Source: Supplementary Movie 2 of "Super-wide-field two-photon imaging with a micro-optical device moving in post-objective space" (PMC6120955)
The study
The authors build a small rotating device carrying a pair of mirrors, placed between the objective of a two-photon microscope and the mouse brain, to switch the field of view between separate cortical areas.

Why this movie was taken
It is a test of the device in a living, awake, head-fixed C57BL/6 mouse viewed through a glass window. Neurons in the forelimb-related primary somatosensory cortex (S1) of both hemispheres express the red calcium indicator R-CaMP1.07 from an injected AAV (synapsin promoter; shown in grey, brighter when calcium rises). Left panel: left S1; right panel: right S1. The fields are imaged in alternation, not at the same instant, in layer 2/3 about 150 µm below the surface. Each field is 909 × 909 µm. The pair was acquired at 3.7 Hz; the movie is motion-corrected and plays at 26× true speed. No clock or scale bar is visible in the frames supplied; the real time between movie frames is not stated.

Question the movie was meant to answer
What calcium signals, if any, can be seen in each of the two fields, at what level of detail, and how do they change over time?

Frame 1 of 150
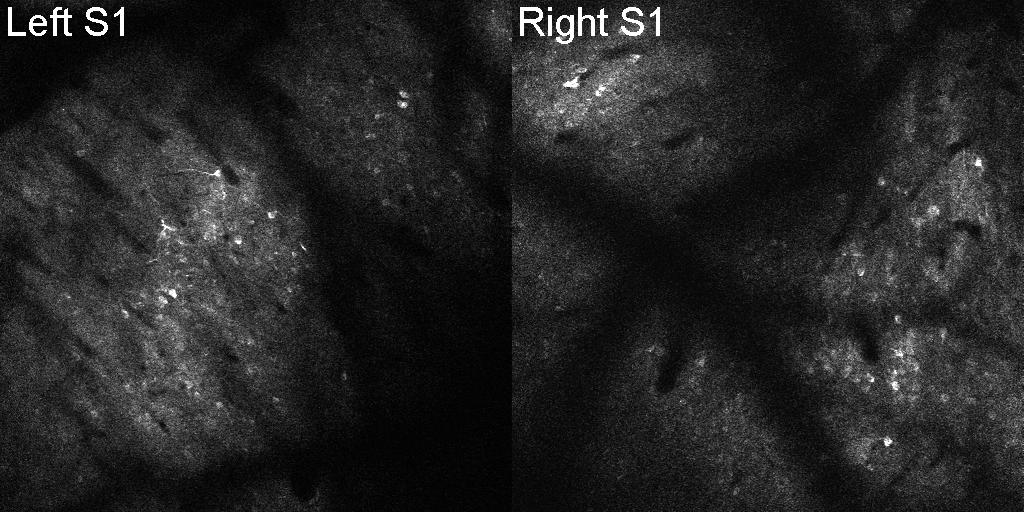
Both fields show layer 2/3 of forelimb S1, where excitatory pyramidal cells and local inhibitory neurons process touch and limb-position input arriving largely from the opposite forelimb. The hemispheres are linked through the corpus callosum, although in mouse S1 callosal axons end mainly in a narrow band at the border with S2 [PMC7959694], so direct links between the two forelimb fields may be sparse. When a neuron fires, voltage-gated channels admit calcium, which binds R-CaMP1.07 and brightens it; in other work the signal from a single spike decays with a time constant of about 0.3 s [PMC5480891]. At 3.7 Hz a lone spike would therefore fade within a frame or two, so the movie should report mainly bursts, without resolving their spikes. It will test whether both populations can be followed cell by cell in the awake animal.

At this moment a minority of somata stand out in each hemisphere above a diffuse glow, probably from unresolved dendrites and axons. Some somata look ring-shaped, as expected where the indicator is weak in the nucleus. In left S1, one bright neuron shows a process tens of micrometres long, and a branched dendrite-like structure lies nearby. Blood vessels leave dark bands by absorbing light, so neurons beneath them are hidden, not necessarily silent. One frame cannot separate firing from strong indicator expression or high resting calcium; only later changes can.

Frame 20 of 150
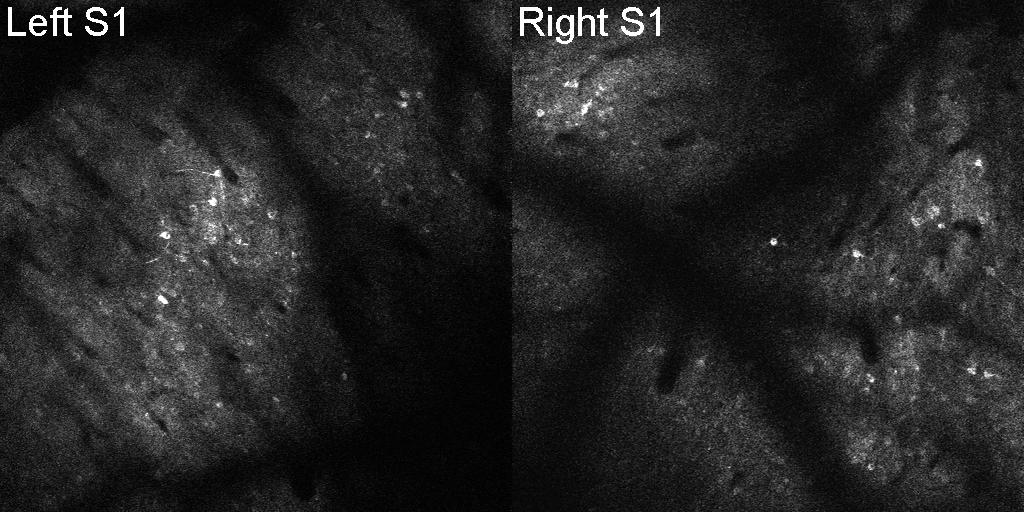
Individual neurons in both hemispheres are turning calcium signals on and off, which settles for many cells the doubt left at frame 1: their brightness tracks activity, not just indicator expression. In left S1, the neuron with the long process dims around frames 13–14, then lights up again along with that process, so calcium rises in a neurite as well as the soma. The branched structure proves to be linked to a soma that brightens strongly by about frame 5 and is still lit at 20. Below it, neighbouring somata peak at different times; one flares around frame 17 and is dim by frame 20.

In right S1, a neuron near the large vessel emerges only at the end, while a soma bright at the start has faded. Since neighbours change independently and vessels stay put, tissue movement is an unlikely cause. This probably reflects sparse, shifting spiking, as known in awake layer 2/3. A pair in left S1 stays fairly bright, so high expression or resting calcium remains possible there.

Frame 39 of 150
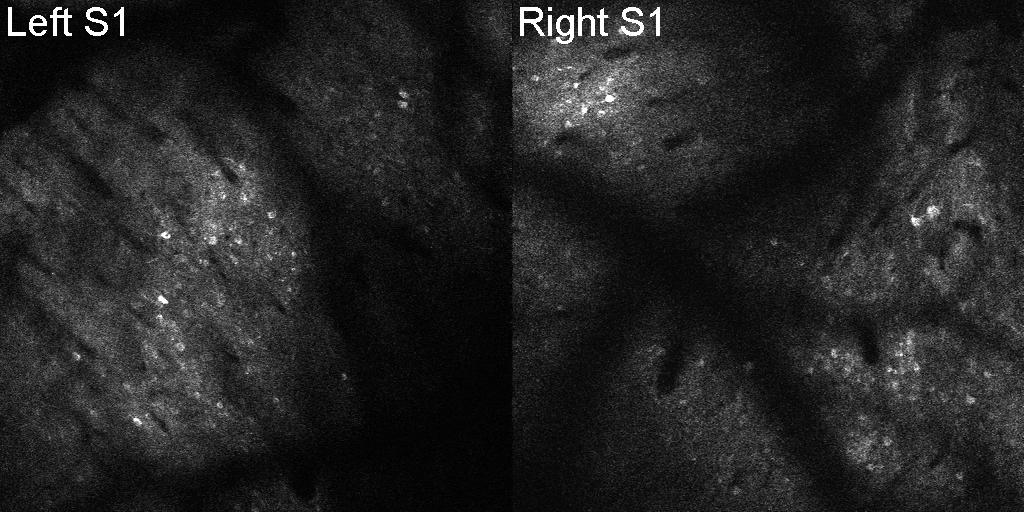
Both S1 populations keep handing activity from one small set of neurons to another, and some cells now show repeated transients. In left S1 the neuron with the long process stays lit until about frame 28, goes dark over 30–34, lights again at 35–37 and has dimmed by 39, so it is probably firing in separate bouts. A neighbour is bright over 27–31, weakens, then returns at 36; by frame 39 two somata in a previously quiet part of the field are bright.

In right S1 the lone neuron by the large vessel fades by frame 26, so its appearance was a brief transient. Another isolated cell across the vessel rises at 33 and is nearly gone by 39. In the dense cluster, an elongated bright structure, perhaps a soma with a dendrite or overlapping cells, dims and recovers while neighbours flash separately. Such clustering may reflect shared input or simply patchy AAV expression. No hemisphere-wide burst appears. The left pair is less constant than it first looked: its lower member brightens over 35–38 while its partner changes little, so firing adds to any high resting signal.

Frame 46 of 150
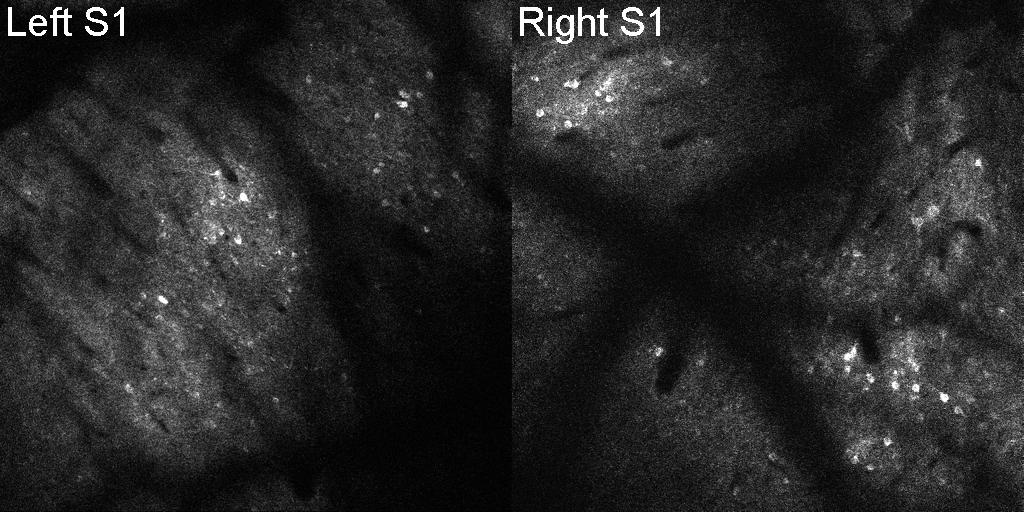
Local groups of neurons are now becoming active close together in time, in contrast to the mostly scattered transients seen so far. In right S1, an isolated soma flares around frame 43 and has faded by 45. In a scattered group on the far side of the large vessel, around a short dark vessel, one soma brightens at 44, more join at 45, and by 46 several are bright together, while the pair farther off that was bright at 39 has dimmed. This staggered recruitment probably reflects shared input from the limb or a change in movement or arousal, perhaps amplified by local excitatory connections.

Left S1 has been more active since about frame 40. Several somata in the patch across its large vessel flare at 41–42, fade by 44, and are conspicuous again at 46, while some cells bright at 39 have dimmed. The near-coincidence between hemispheres at 46 could reflect a common drive, but the movie shows no limb movement and does not test callosal transmission. Vessel outlines do not change in either field, so calcium activity explains these steps better than a depth shift.

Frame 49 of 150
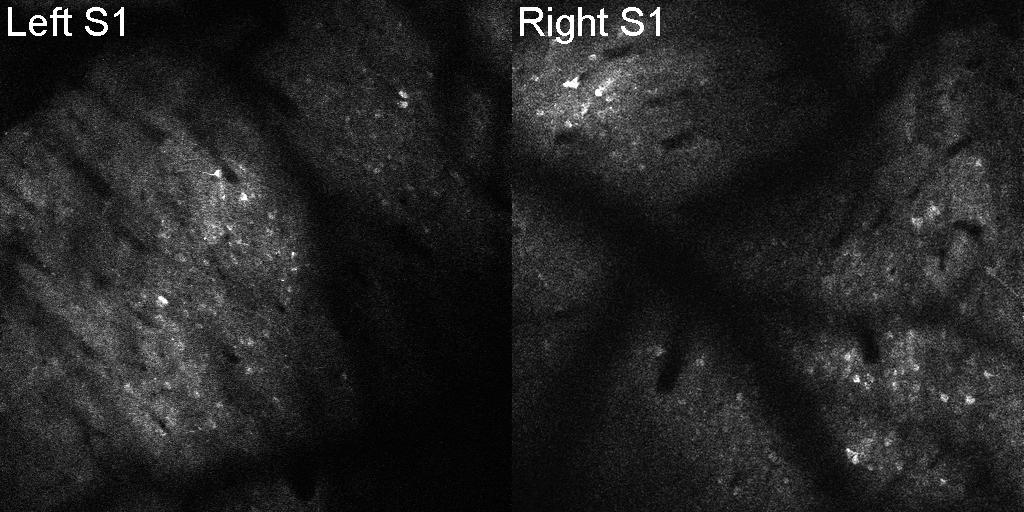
The joint activation in right S1 is breaking up. The somata that were bright together beside the short vessel at frame 46 dim over the next frames, most likely as spiking drops and calcium is pumped out and R-CaMP1.07 releases it. New neighbours take over: a soma with a short process appears at 47 and stays lit, one close to it brightens by 47 and again at 49, and another near the vessel stands out at 49. Local drive is therefore probably moving through different members of this scattered group, rather than ending for all at once. A thin, straight neurite also emerges at 49, perhaps a dendrite or axon with raised calcium.

In left S1, the patch across the large vessel is still lit at 47 and fades together by 48, as expected for transients, with vessel outlines unchanged. The lower member of its bright pair peaks at 47 and declines with them. Elsewhere, the neuron with the long process, already lit at 46, dips at 47 and is bright again at 49, its process visible at 48, out of step with the fading patch.

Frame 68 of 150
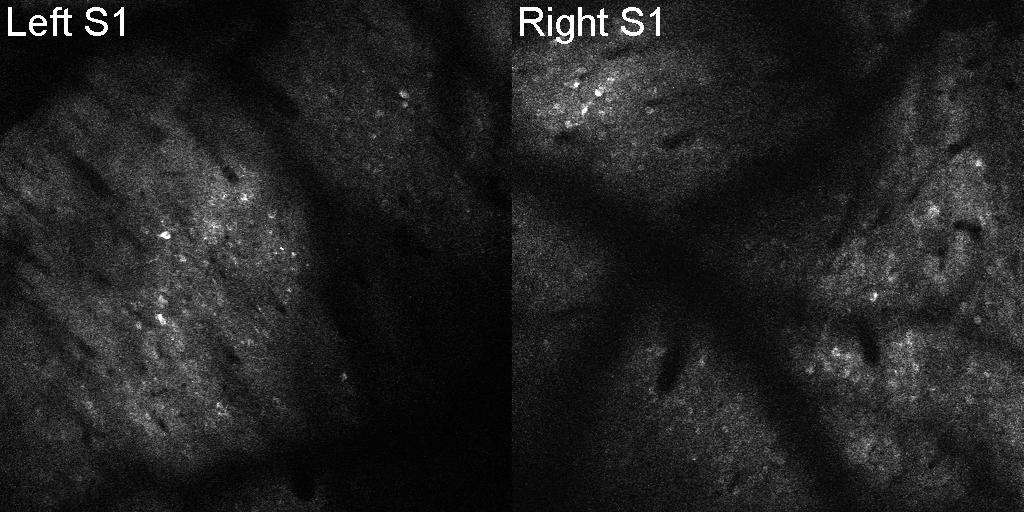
A second, broader bout of activity builds through both S1 populations, peaks at frame 62 and then subsides, with most of its members silent again by 68. In left S1, a close group of somata joins in steps: one is bright at 59, at least three at 62, two at 65, and mainly one at 68. The neuron with the long process fires again at 59, and somata across the large vessel brighten over 59–62 before fading. In right S1, activity rises earlier, from about 56; several cells of the scattered group are lit by 59, and at 62 a small set at its edge flares, fading by 65.

Cells recruited around 46 are strongly over-represented: about two-thirds of the left sites and half of the right sites that rose then rise again around 62. The repeat, with vessel outlines unchanged, makes a shared influence such as movement or arousal more plausible, though it remains unproven.

Single neurons also act outside this bout. In left S1, one soma with short processes flares at 52 and is gone by 55, and the branched neuron's soma becomes very bright from 66; in right S1, one by a vessel peaks at 65.

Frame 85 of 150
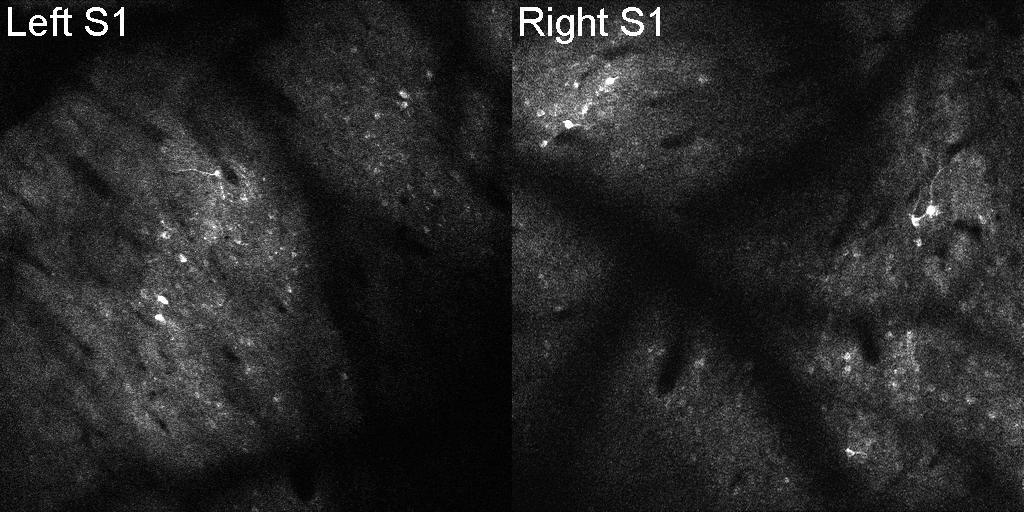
Both S1 populations pass through a lull, restart in a few cells, and by frame 85 are entering another broad bout. At 74 few somata are bright in either hemisphere. By 77, in left S1, the branched neuron lights with its dendrites, two neighbouring somata that were often bright earlier become intense again, and the neuron with the long process starts up. In right S1 a lateral soma brightens too. This restart involves few cells, and overall activity falls back by 79, so it is weaker evidence for a shared influence than the bouts at 46 and 62.

The cells then diverge. In left S1 the branched neuron weakens from 80, while the two neighbours dip and are bright again at 85, probably through renewed spiking; the neuron with the long process fires again at 85, just as many cells across the large vessel light together. Right S1 builds from about 80: a chain of somata in its dense cluster intensifies over 82–85, and the lateral soma, bright since 77, is joined by a neighbour, with a thin, probably dendritic, process visible. Local input or recurrent excitation may sustain this.

The left pair across the large vessel is dimmer in the lull and its lower member brightens again at 85, so activity contributes to its signal.

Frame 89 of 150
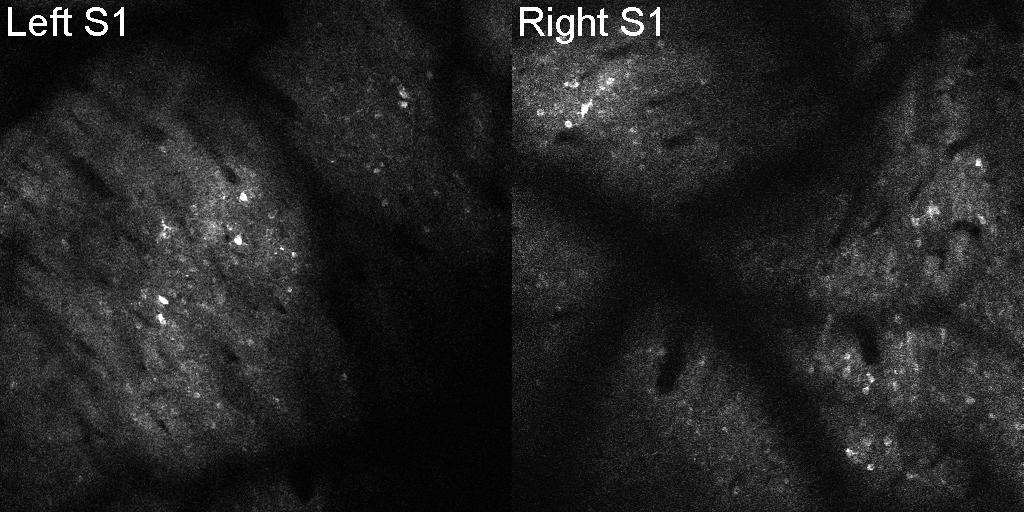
The bout peaks in both hemispheres together at frame 87, when roughly one in eight followed sites rises above its own recent level, then collapses by 89. Many members are the cells that joined at 62, so the two populations appear to share a recurring drive, perhaps movement or arousal, that reaches an overlapping set of neurons each time. Vessel outlines do not shift, so this is not a change of depth.

Individual cells still follow their own course. In left S1 the neuron with the long process drops out after 86, soma and process together, while two somata close to it become bright by 87 and stay so through 89. Across the large vessel many somata flare over 85–87 and fade; in the bright pair the lower member flares over 86–88 while the upper dims and recovers by 89.

In right S1 the lateral pair and its thin process fade over 87–89, just as a soma farther along that patch lights up. Below them, a scattered group of somata across a vessel brightens together at 87 and partly persists. In the dense cluster one soma flares and weakens by 89 as the elongated structure stays intense. The diffuse glow in both fields also swells and falls, consistent with summed dendritic and axonal calcium.

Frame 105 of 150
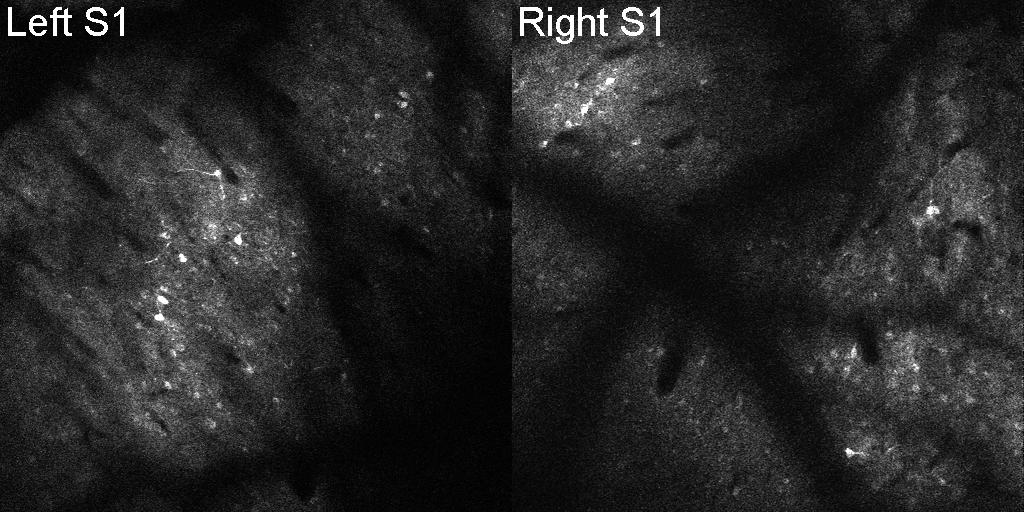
Activity falls to a low in both S1 fields around frames 92–94, then recovers in right S1 a few frames before left. In left S1 the two somata beside the long-process neuron fade by 92, and until 97 few cells remain bright. Firing probably resumes around 99–100, when the branched neuron lights with its dendrites. One of those two somata returns at 102, and the long-process neuron rejoins at 105, with calcium now visible in processes leaving its soma in two directions.

The two neighbours that intensified at 77 separate: one stays bright throughout, while the other nearly vanishes at 97, returns at 100 with fine processes, weakens, then flares at 105. Different spiking probably explains this, although the persistent cell could also have high resting calcium.

In right S1 the scattered group is mostly dim by 92 and the dense cluster quietens too, apart from a few persistently bright somata. More cells light over 95–98; a lateral soma and its long, probably dendritic, process flare at 96–97 and fade from 99, and another soma with a short process lights at 104–105. The shared low fits a common influence on both fields, while the different recoveries show that local activity adds its own timing.

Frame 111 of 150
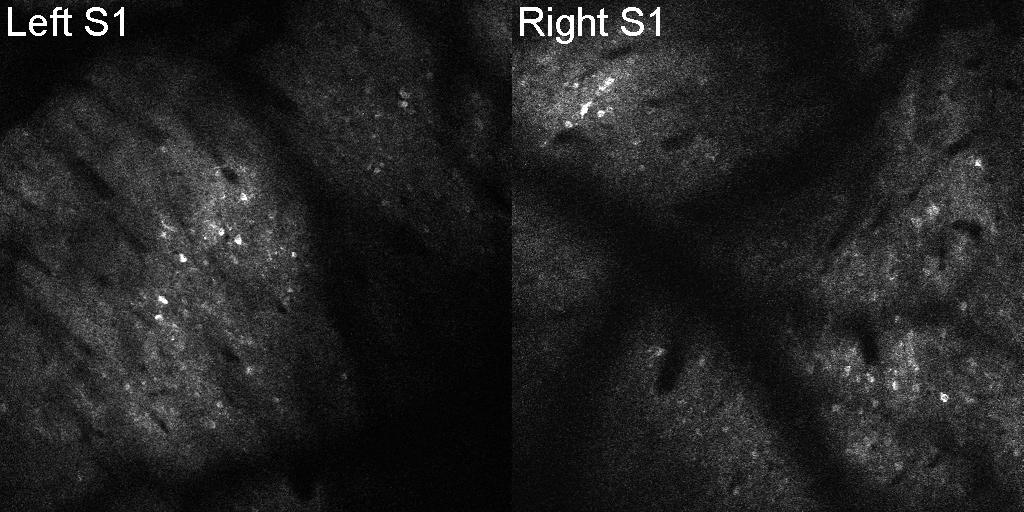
Both S1 populations pass through another joint bout, peaking at frames 108–109 and over by 111. In left S1 many somata across the large vessel light together at 108–109, including the lower member of the bright pair, and then fade. Many cells that rise also rose at 87, and vessel outlines barely change, so a returning shared drive is more likely than a depth shift.

Other left cells keep separate timing. The long-process neuron loses signal in its processes by 106 and in its soma over 107–111, as expected when spiking slows and calcium is cleared. A soma close to it becomes intense at 108 and remains lit, weaker, at 111. Of the two neighbours that intensified at 77, the one that flared at 105 declines gradually while the other persists. A soma below them peaks at 107. The branched neuron's soma fades from 105, but one of its branches relights at 109.

In right S1 the soma with a short process fades over 107–110, while somata farther up that patch light in steps over 108–109, with another at 111. A cell beside a vessel brightens around 108–109 and a lateral cell around 110. The dense cluster weakens after 107, though its elongated structure stays bright.

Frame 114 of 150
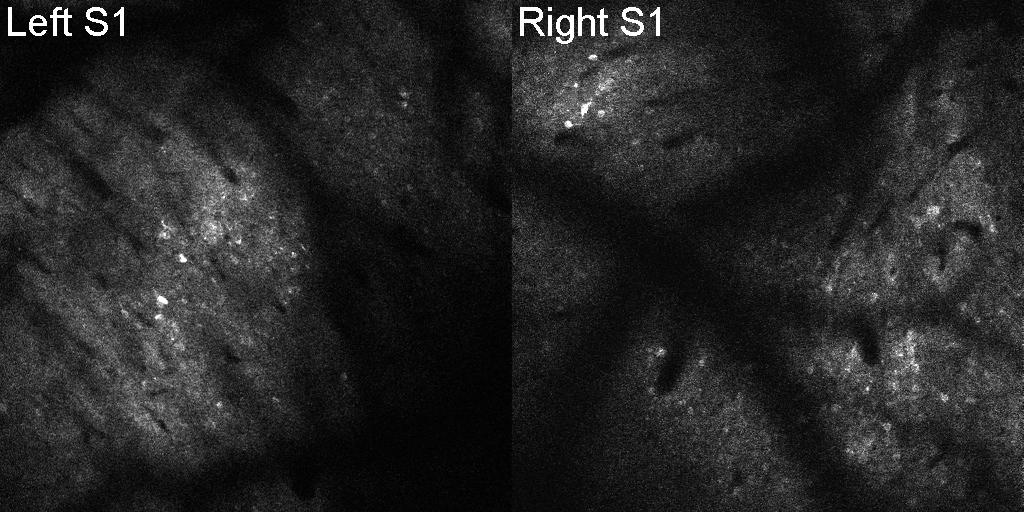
Left S1 quietens after the joint bout, but not in every cell, while right S1 dips at 112 and is regaining cells by 114. In left S1, the group near the long-process neuron weakens: its two brightest somata dim over 112–114 while the diffuse glow around them persists, so calcium in dendrites and axons may outlast the somatic signal. The branched neuron and its dendrites stay lit. Of the two neighbours that intensified at 77, the persistent one dips at 112 and is intense again by 114. The pair across the large vessel is dim over 112–114.

In right S1, a thin, straight neurite near the lateral soma flares at 112, fades to a stub at 113 and is nearly gone by 114. The scattered group has fewer distinct somata at 112. In the dense cluster, by contrast, two somata at its edges brighten by 113 as its upper chain dims, suggesting another local handover.

Vessel outlines change only slightly, most at 114 in left S1, so a small depth shift may add to the losses there; falling calcium after the bout probably explains most of them, and the opposite changes within the right cluster fit firing better.

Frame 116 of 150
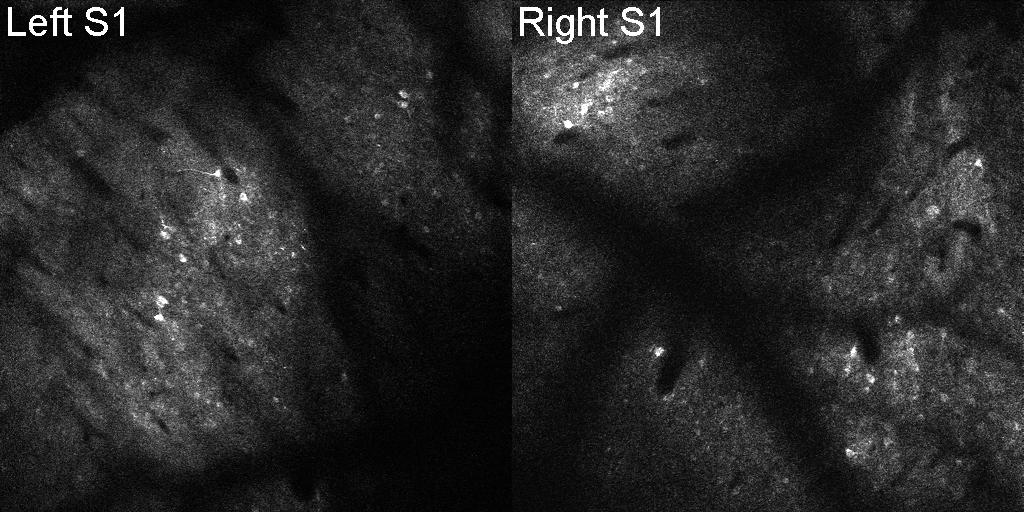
Somatic signal returns in both hemispheres by frame 116, probably mainly through renewed firing. In left S1 the long-process neuron reappears abruptly at 115, soma and process together, and a nearby soma stands out by 116. The vessel beside it changes outline slightly at the same time, so a small focal component is possible and this onset is less secure as a new bout than earlier ones. The pair across the large vessel also recovers, its upper member at 115 and its lower at 116, and faint somata around it emerge at 116; this staggered order fits firing better than a single refocusing.

Opposite changes also fit firing. Of the two left neighbours that intensified at 77, the persistent one weakens as its partner brightens by 116. In right S1, the dense cluster loses its upper edge soma while its lower edge soma stays intense and the surrounding glow swells, suggesting summed neurite activity. In the scattered group, one soma with a short process flares at 115 and weakens, while others near the vessel strengthen by 116. The lateral soma is bright only at 116.

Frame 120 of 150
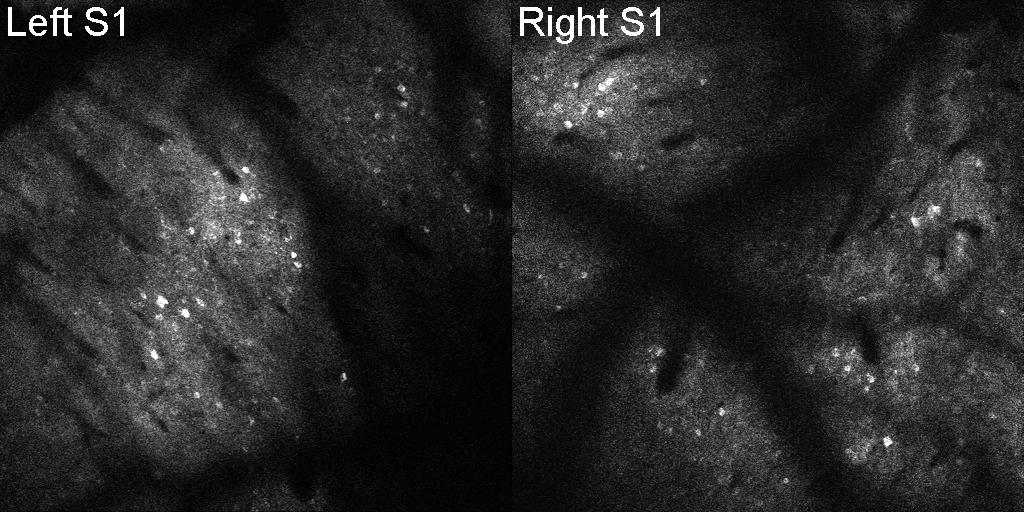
Between frames 118 and 120 the tissue moves relative to the imaging plane in both hemispheres, bringing a different set of neurons into view. Small vessel outlines change together in the two fields, most of the way by 120, and cells that had never been visible appear at 119–120 in widely separated places: in left S1 one beside the vessel next to the long-process neuron, one close to the two neighbours that intensified at 77, one at the patch edge and one above the bright pair; in right S1 several around the vessels. Simultaneous entry at unrelated sites fits depth movement, common in awake imaging [PMC7318612], better than firing. The long-process neuron dims as part of the same change, so its loss at 120 does not show that it stopped firing.

Changes before 118 are safer as firing. The soma near the long-process neuron intensifies at 117 and persists. In the right scattered group one soma brightens over 117–118. Over 118–119 a right lateral soma lights with branched, probably dendritic, processes, consistent with calcium throughout the cell, but only somata remain distinct by 120, when the plane has moved. The left lower neighbour's dimming and the branched neuron's fading over 117–120 may combine both causes.

